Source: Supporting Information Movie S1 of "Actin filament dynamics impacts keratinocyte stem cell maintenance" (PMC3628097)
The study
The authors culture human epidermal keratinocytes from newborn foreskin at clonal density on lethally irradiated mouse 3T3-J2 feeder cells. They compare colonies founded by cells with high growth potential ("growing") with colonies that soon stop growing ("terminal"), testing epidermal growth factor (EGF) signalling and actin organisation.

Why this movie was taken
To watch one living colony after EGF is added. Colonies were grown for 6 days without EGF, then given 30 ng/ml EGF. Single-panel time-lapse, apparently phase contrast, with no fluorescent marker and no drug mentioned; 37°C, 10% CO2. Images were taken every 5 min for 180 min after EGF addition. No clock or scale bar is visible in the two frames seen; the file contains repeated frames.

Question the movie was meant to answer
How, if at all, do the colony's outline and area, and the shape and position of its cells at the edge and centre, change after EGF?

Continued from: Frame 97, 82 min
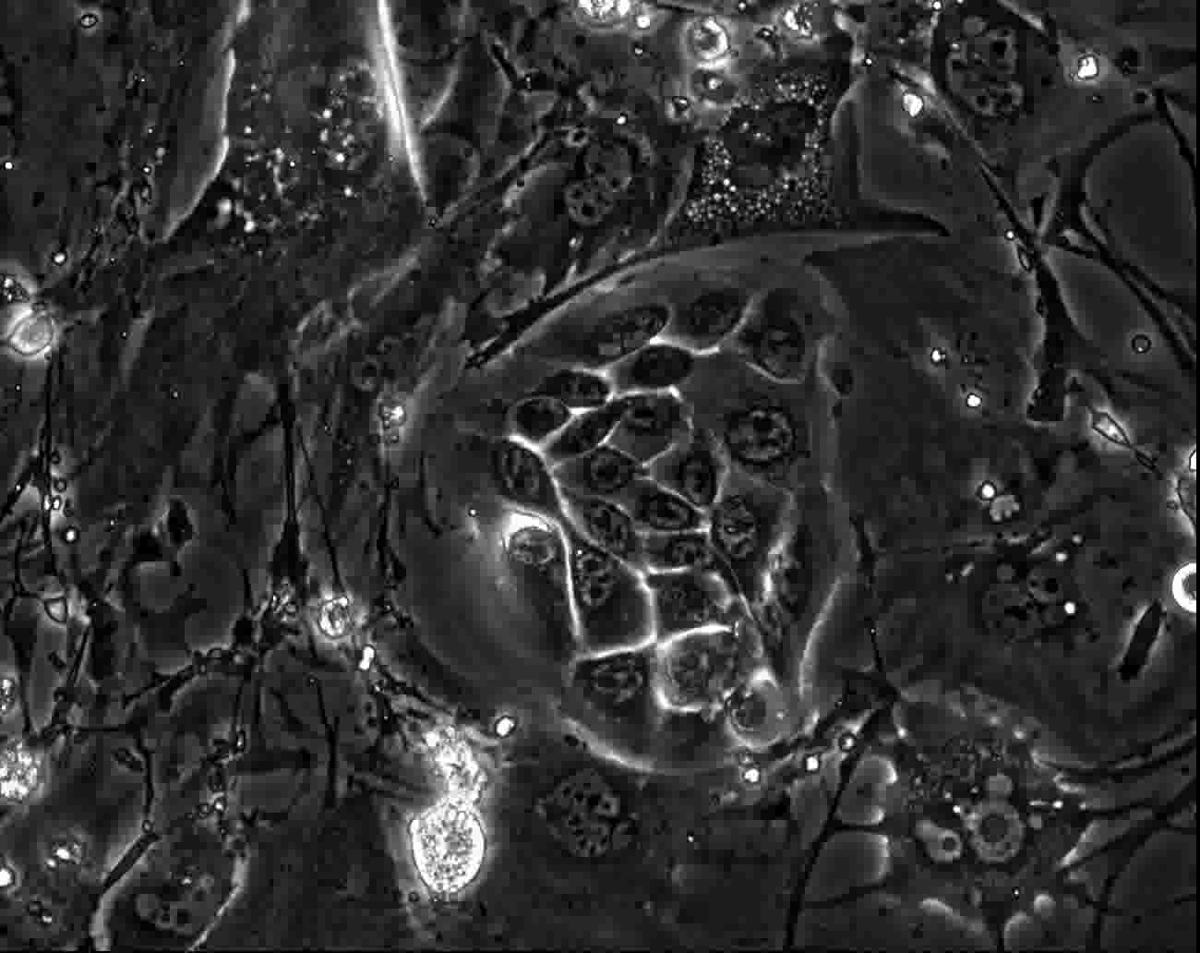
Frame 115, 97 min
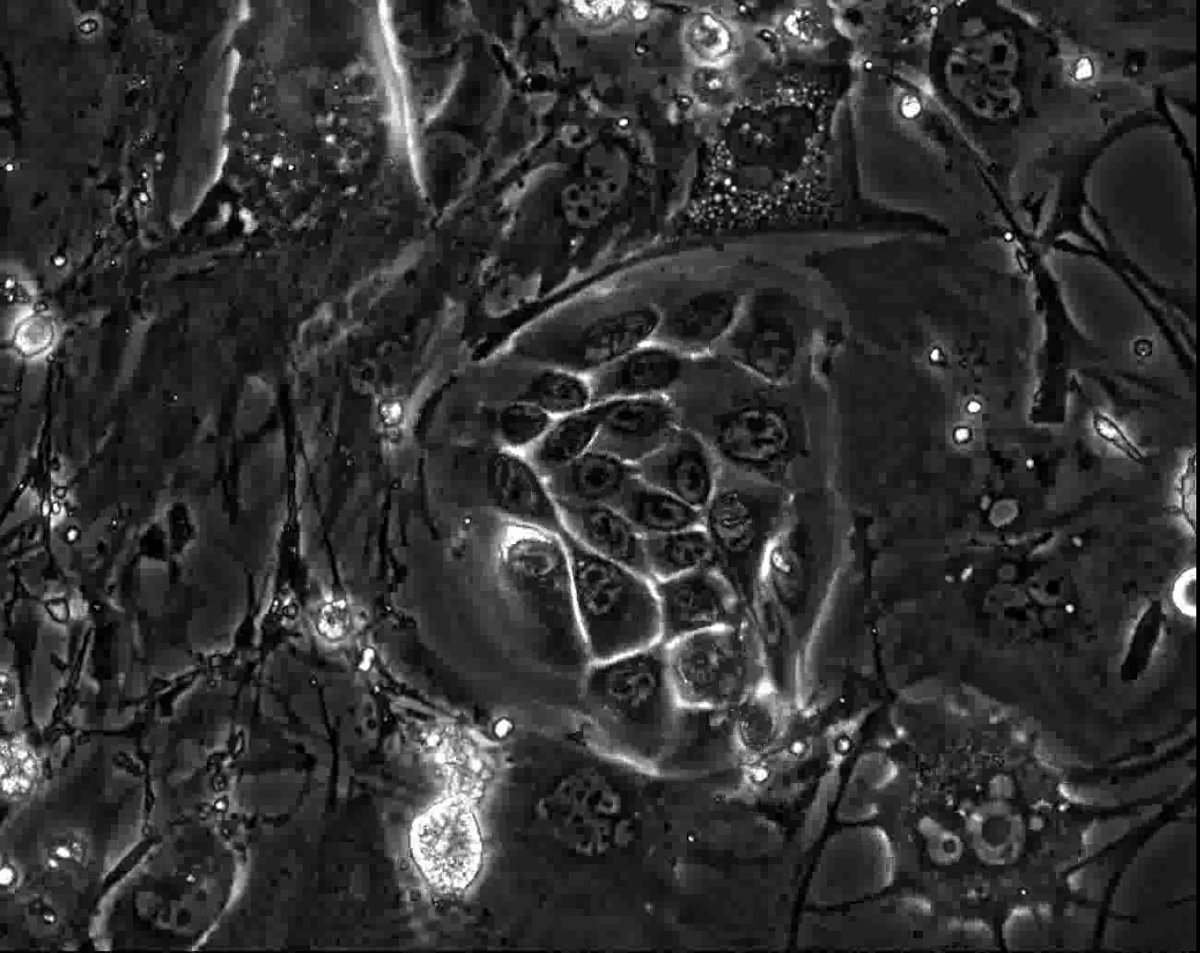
The colony keeps turning counterclockwise as a joined sheet, by a little under four degrees, and its cell group spreads by another few percent, slightly past its starting area. Cells at the top drift toward the left flank, left-flank cells move down and the lowest cells move the other way. Neighbours stay together, so junctions still transmit uneven rim traction. At the upper-left shoulder, on the side the upper cells approach, the lamella's curved edge becomes distinct from about 87 min and bulges outward, probably as protrusion continues.

On the right flank, the roughened border gathers by 87 min into a bright, compact fold beside a nucleus, with a small curled tip by 92 min. Slender nuclei beside and below it become clear again. The earlier blurring was therefore more likely a passing ruffle or local thickening than lasting overlap; these narrow cells may be squeezed or sheared as the sheet turns.

The lower refractile cell loses its rounded outline and narrows against the margin, undivided and still in contact with its neighbours, which argues further against mitotic rounding.

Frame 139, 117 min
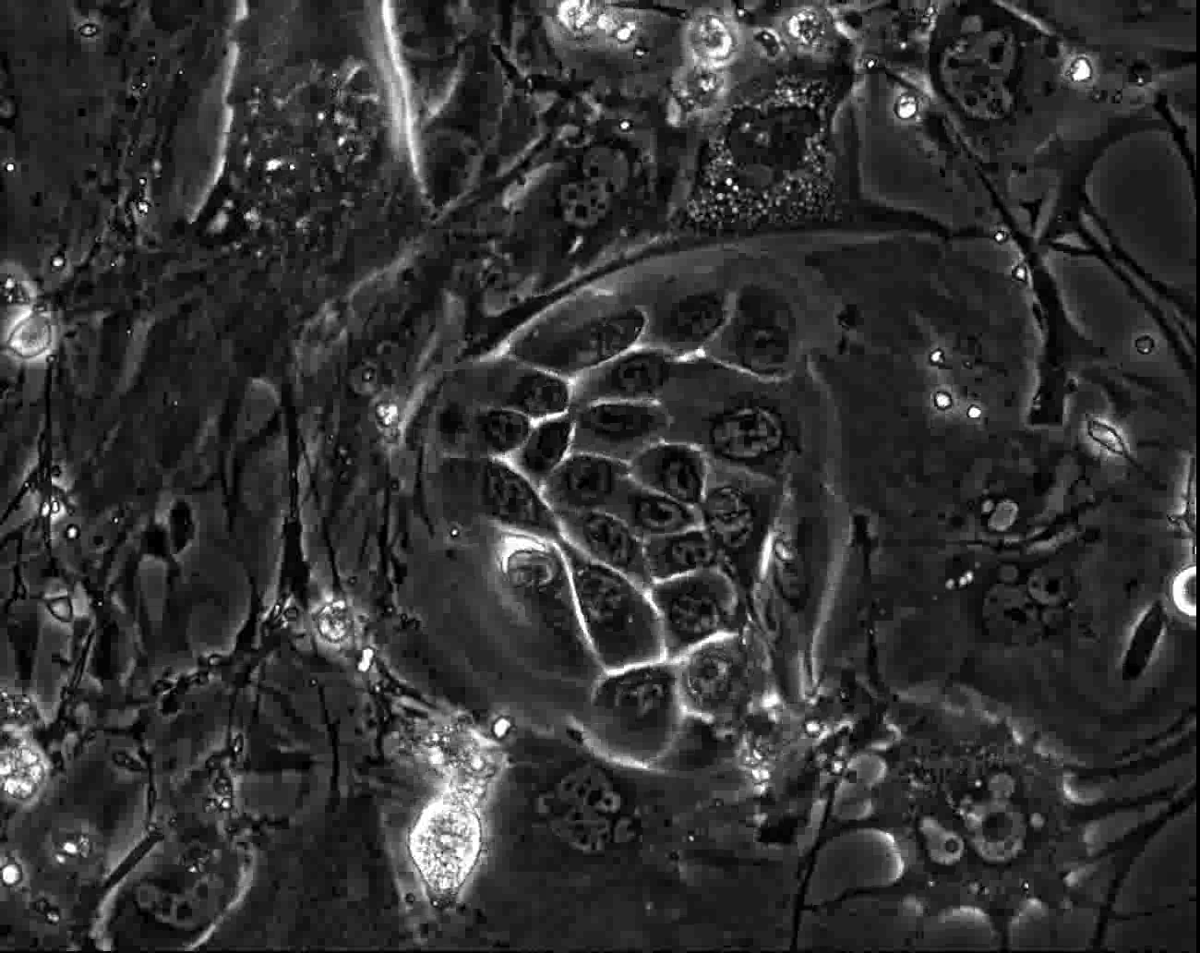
The colony keeps turning counterclockwise as a joined sheet, by about three degrees, while stretching along its long axis. The upper and upper-left cells drift toward the left flank, left-flank cells move down, and the bottom cells move sideways and outward, so the top and bottom nuclei end up slightly further apart and the cell group now covers a few percent more area than at the start. The sheet is thus spreading as it turns, more slowly.

The small upper-left cells rearrange most. One pivots from slanted to nearly upright, its borders thickening, probably because neighbours squeeze it as the sheet shears. The uppermost cell's border now reaches almost to the rim there, suggesting it has extended in the direction of the turn.

At the bottom, a curved border sharpens from about 107 min and closes one cell's outer lamella into a rounded lobe. Beside it, the formerly refractile cell loses its outline among bright granules by 114–117 min. It may be degenerating, overlain or obscured by debris, so the earlier reading of simple flattening is less secure; no division is visible.

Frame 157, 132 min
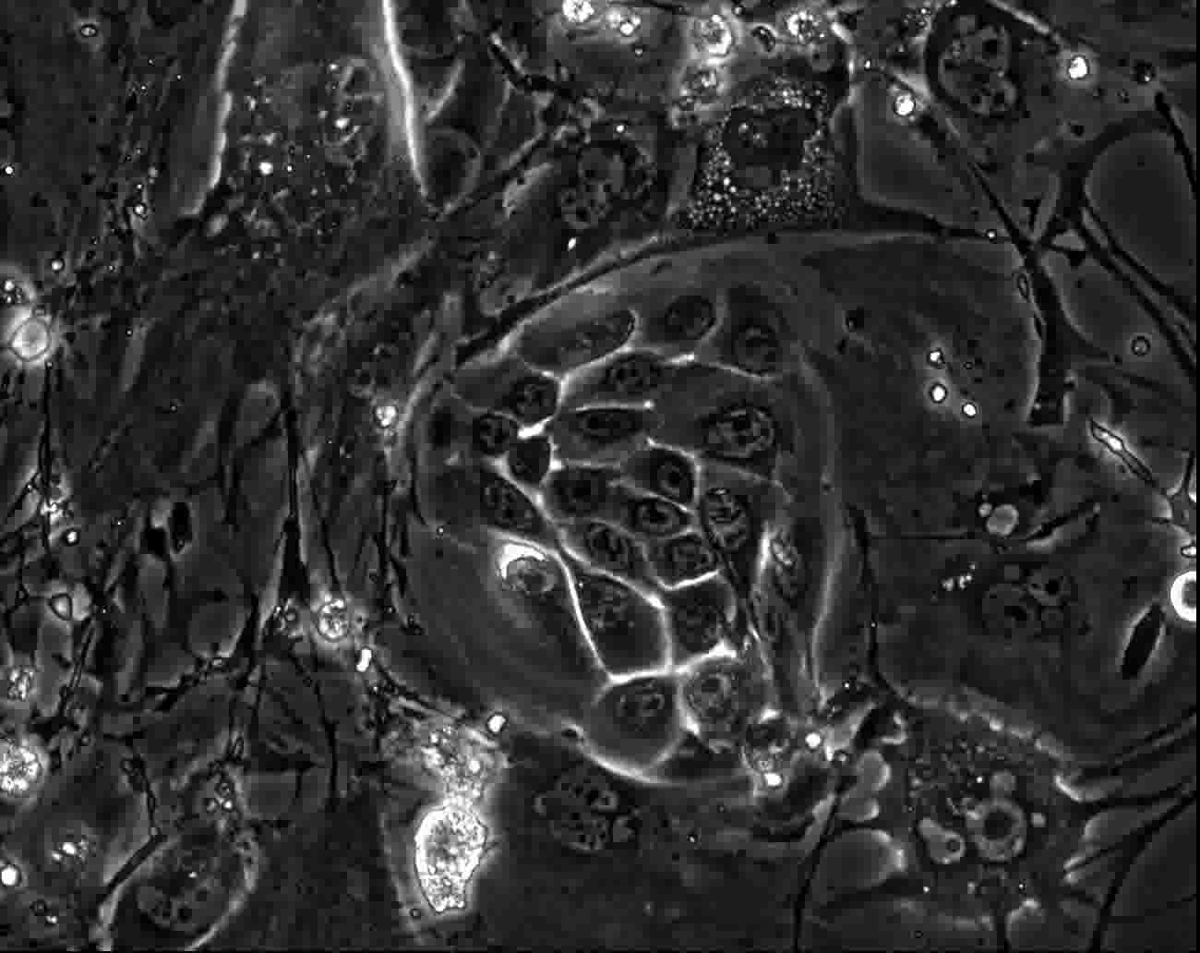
The colony turns only a little further, perhaps two or three degrees, and lengthens more clearly along its long axis. Cells at the top still drift toward the left flank, but the lowest cells now move mainly outward. Two cells above them follow while the mid-colony nuclei shift less, so the lower colony is being stretched through contacts that hold.

Local protrusion probably supplies part of this pull. From about 122 min the bottom cell beside the rounded lobe fans out a thin, dark sheet, and by 132 min its edge continues the colony's lower rim. Such an advance is normally actin-driven, though actin is unseen here.

The small upper-left cell that had pivoted upright becomes shorter and rounder, as expected if its neighbours compress it. Among the granules at the lower margin, a small rounded body becomes visible from about 125 min. It may be the formerly refractile cell, shrunken or dying, or separate debris; no division is seen. The adjacent feeder also rearranges its processes, so it could be changing the space available there.

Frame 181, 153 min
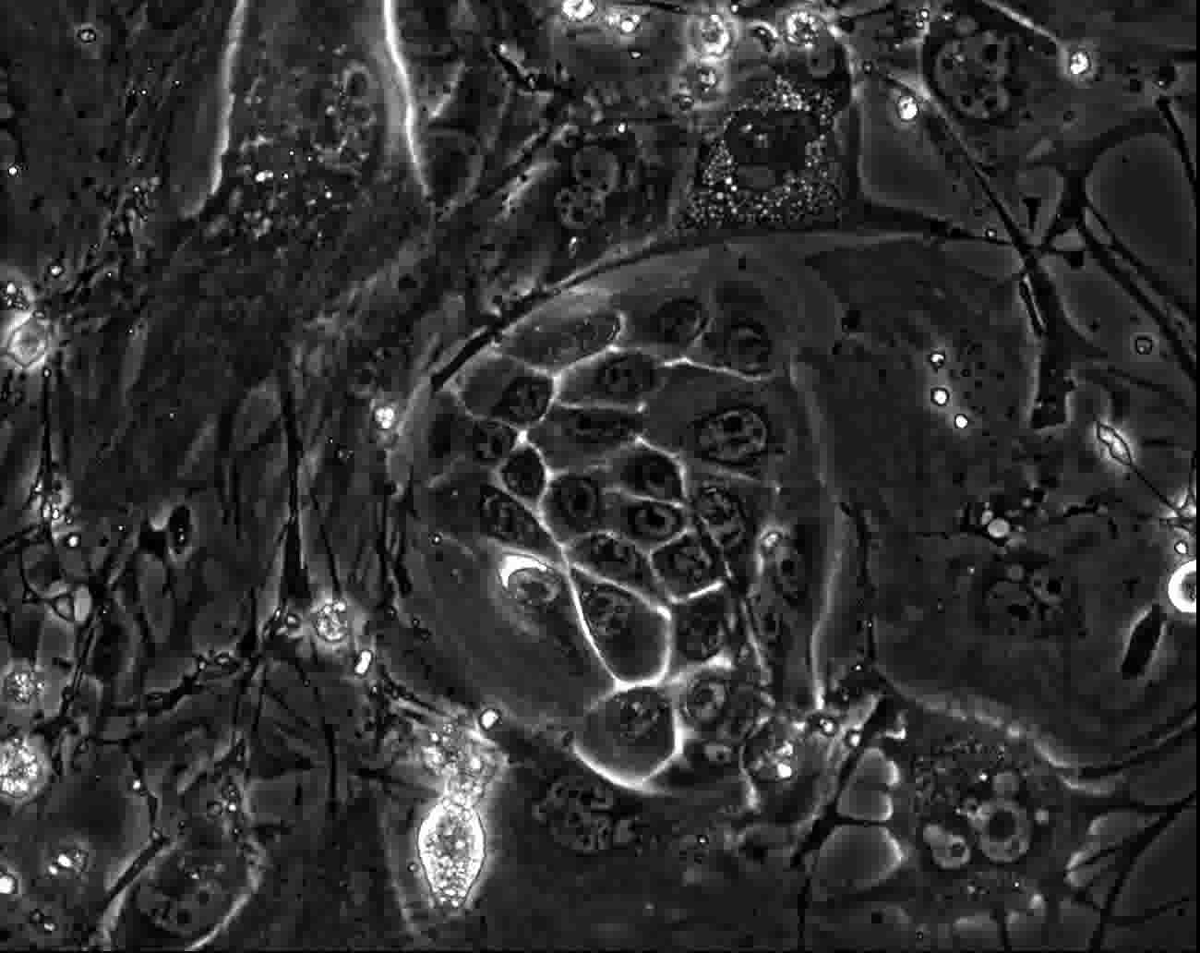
The colony keeps creeping counterclockwise, by only about two degrees, still joined. The upper cells drift toward the left flank and left-flank cells slide down, while the lowest nuclei move mainly outward. From about 140 min the upper right margin, which had stayed nearly still for two hours after its first withdrawal, begins to draw in again, while the lower rim advances. The colony is therefore shifting its footprint as well as turning, probably because traction at the advancing edges outweighs adhesion at the trailing right flank.

The small upper-left cell that had looked squeezed recovers. Its thickened borders thin from about 143 min, and by 153 min it is taller along its upright axis, with a clear nucleus. Its compression was therefore reversible, probably relieved as neighbours slid past.

At the bottom, one cell deepens into a pronounced lobe, and its neighbour's thin sheet broadens beside it, consistent with continued actin-driven spreading. A narrow strand with a bright tip forms near the granules by about 139 min and persists; it could be a retraction fibre or feeder process. The right-flank fold shrinks to a small round body, as expected if the ruffle collapsed, perhaps into a vacuole. No division is visible.

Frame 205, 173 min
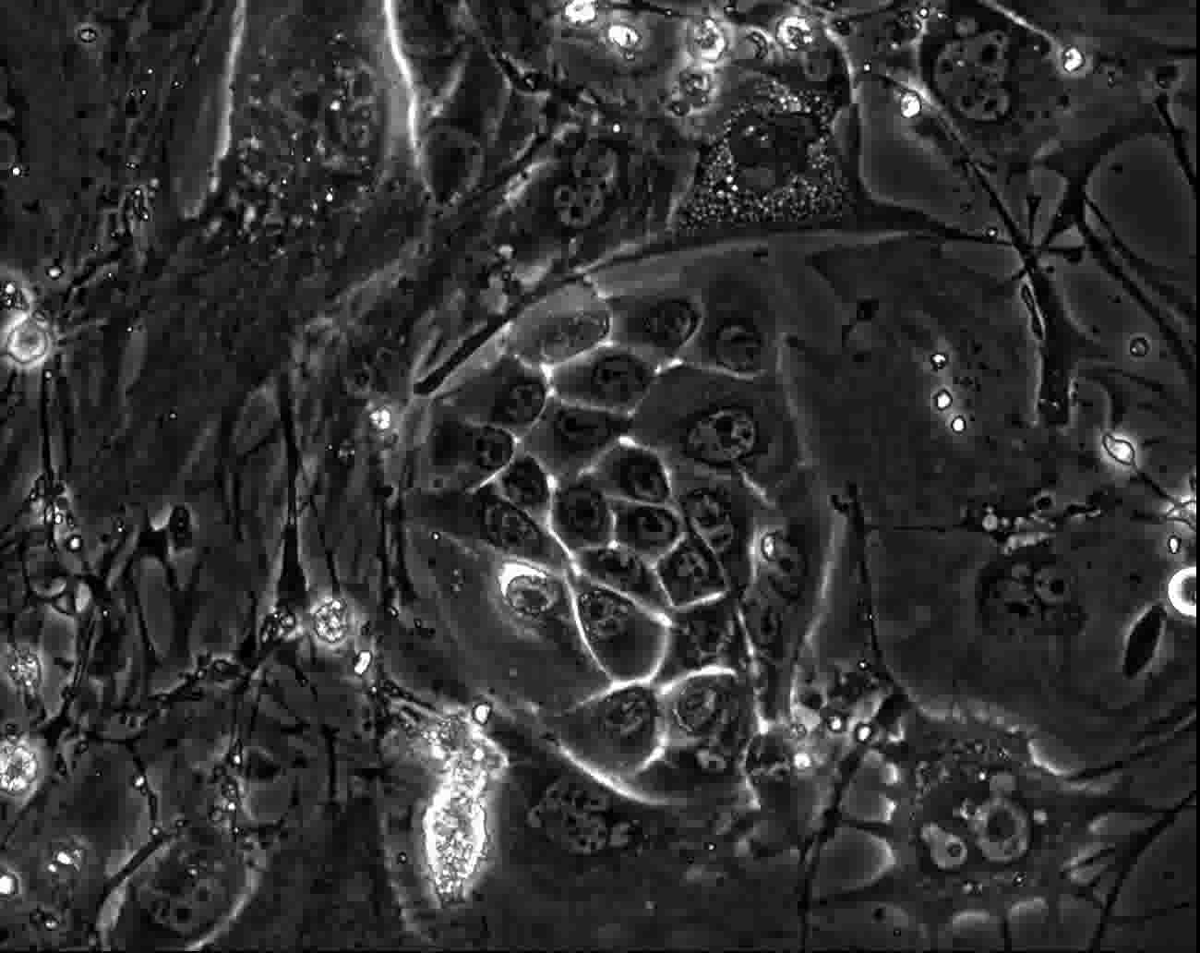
The colony's collective turn has nearly stalled, and its lower end no longer follows it. Top cells still drift toward the left flank and the small upper-left cells edge down, but the two lowest nuclei have also shifted toward the left flank, more after 163 min than before, against the earlier rotation. The upper right margin keeps drawing in and the right-flank nuclei move with it toward the centre. The cell group therefore narrows while still lengthening slightly, and its area falls by about 2%, ending its slow spread.

The left-hand bottom cell probably drives the reversal at the lower end: its rounded lobe flattens into a broad, pointed front extending along the rim, as local protrusion with new traction would produce. The neighbouring bottom cell follows, and a thick, arched border sharpens along its inner side from about 163 min. On the other side, the lower right rim bends inward by 173 min, consistent with local retraction or crowding beside the granules.

Contacts hold, no cell escapes or divides, and the left-flank cell stays refractile. Through 173 min, the colony has reshaped without scattering; one colony without an untreated control cannot show that EGF caused it.

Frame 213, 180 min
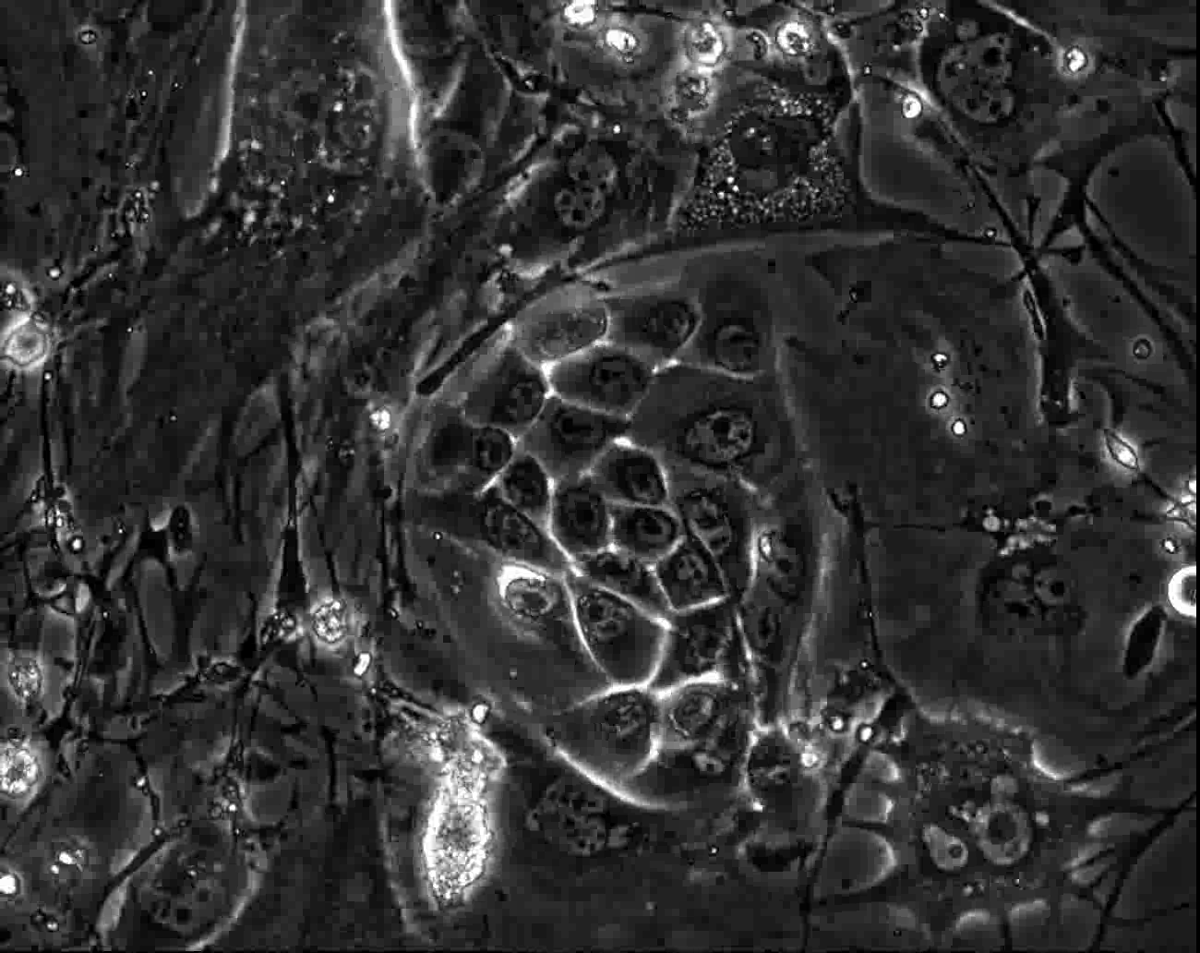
The colony ends this three-hour window still joined, its collective turn stopped while its lower and right margins keep remodelling. Upper and central cells barely move, but the right-hand bottom nucleus shifts outward and slightly further toward the left flank. The arched border on its inner side flattens and roughens, probably as the moving cell crowds or ruffles against its neighbours. Local traction therefore seems to outweigh coordinated turning here.

The lower right rim's sharp edge softens into a broader band and a slender nucleus beside it clears, consistent with its ridge relaxing or respreading. By 179 min a rounded, cell-like body with internal structure stands out beside the granules. It could be the formerly refractile cell still intact, which makes the earlier suggestion of its death less secure, but feeder material remains possible.

No division or escape is visible. After EGF addition, this colony drew in within minutes, then turned by about thirty degrees, sheared and spread slowly back past its starting cell area with its contacts intact; without an untreated control, EGF's role remains unproven.

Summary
This young keratinocyte clone works as a mechanical sheet: intact contacts, probably cadherin junctions, link its small central cells, while broad rim lamellae grip the substrate among non-dividing feeders. In other epithelial cells, EGF activates Rac, PI3K and ERK and can raise protrusion and contractility; the study attributes shrinking of terminal colonies to myosin acting on circumferential actin through EGFR, ERK and MLCK. None of these was measured here.

Within 10 min of EGF the colony drew inward, a rim band swept toward the centre and cell borders brightened; the area spanned by the cells fell by about 9–10% by 15 min. The sheet was already turning counterclockwise by 10 min. It turned about 20° by 82 min and about 30° by 132 min, then almost stopped. Neighbours mostly stayed together, but the sheet sheared and slowly spread, regaining its starting cell area by about 80 min and ending roughly 10% above it. It also moved bodily toward its left and lower flanks by nearly one cell's width. Left-flank folds multiplied around 51 min, then faded into smooth lamella. From about 122 min the lower cells advanced, from about 140 min the upper right margin drew in again, and after 153 min the lowest nuclei moved against the earlier turn. No division or escape was visible by 180 min.

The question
Partly answered. The response has two phases: fast contraction in the first 15 min, then slow turning and re-spreading. Cell positions show the area change; the full outline cannot be measured because the left rim is thin and indistinct. The upper right margin withdraws at 0–15 min and again after 140 min, the upper-left notch fills by 66 min and the lower rim advances late, so the edge is redistributed rather than expanded evenly. Central cells turn with the sheet, some squeezed or stretched, and remain polygonal and joined (36, 82, 132 and 180 min).

The study's other filmed colony gives a comparison. It holds well over a hundred small cells, widens from the first 5 min to about 25% more cell area by 130 min, and turns by less than three degrees. The study describes growing colonies as expanding and terminal ones as shrinking after EGF. On behaviour and cell number this small clone is therefore more likely the terminal colony (Movie S2) than the growing one, although it re-spreads later and the file name does not settle it. Without pre-EGF footage or an untreated colony, EGF cannot be shown to be the cause.

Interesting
1. The contraction and the turn may be separate processes. The contraction is over by 15–20 min, whereas the turn continues for over two hours. In keratinocyte colonies, ROCK and myosin inhibitors abolish EGF-induced colony dynamics but leave collective motion intact (PMC6904747). The two phases are clear here, the mechanism only probable. Film before and after EGF with vehicle, blebbistatin, an MLCK inhibitor or a Rac inhibitor, with traction force microscopy.

2. The left-flank cell stays refractile to 180 min, whereas the lower refractile cell loses its halo and later becomes hard to identify. The persistent cell could be stratifying, differentiating or weakly attached. Its persistence is clear; its fate is unknown. Follow it for longer, then stain for involucrin, keratin 10, integrin β1 and cleaved caspase-3.

3. The turn stalls as the lower cells reverse beside rearranging feeder processes, so feeders may obstruct or redirect the colony. I have low to moderate confidence, since the lower cells' own protrusion could suffice and the turn had been slowing since about 100 min. Label feeders and keratinocytes separately, remove nearby feeders by laser, or compare feeder-free matrix and feeders lacking EGFR.

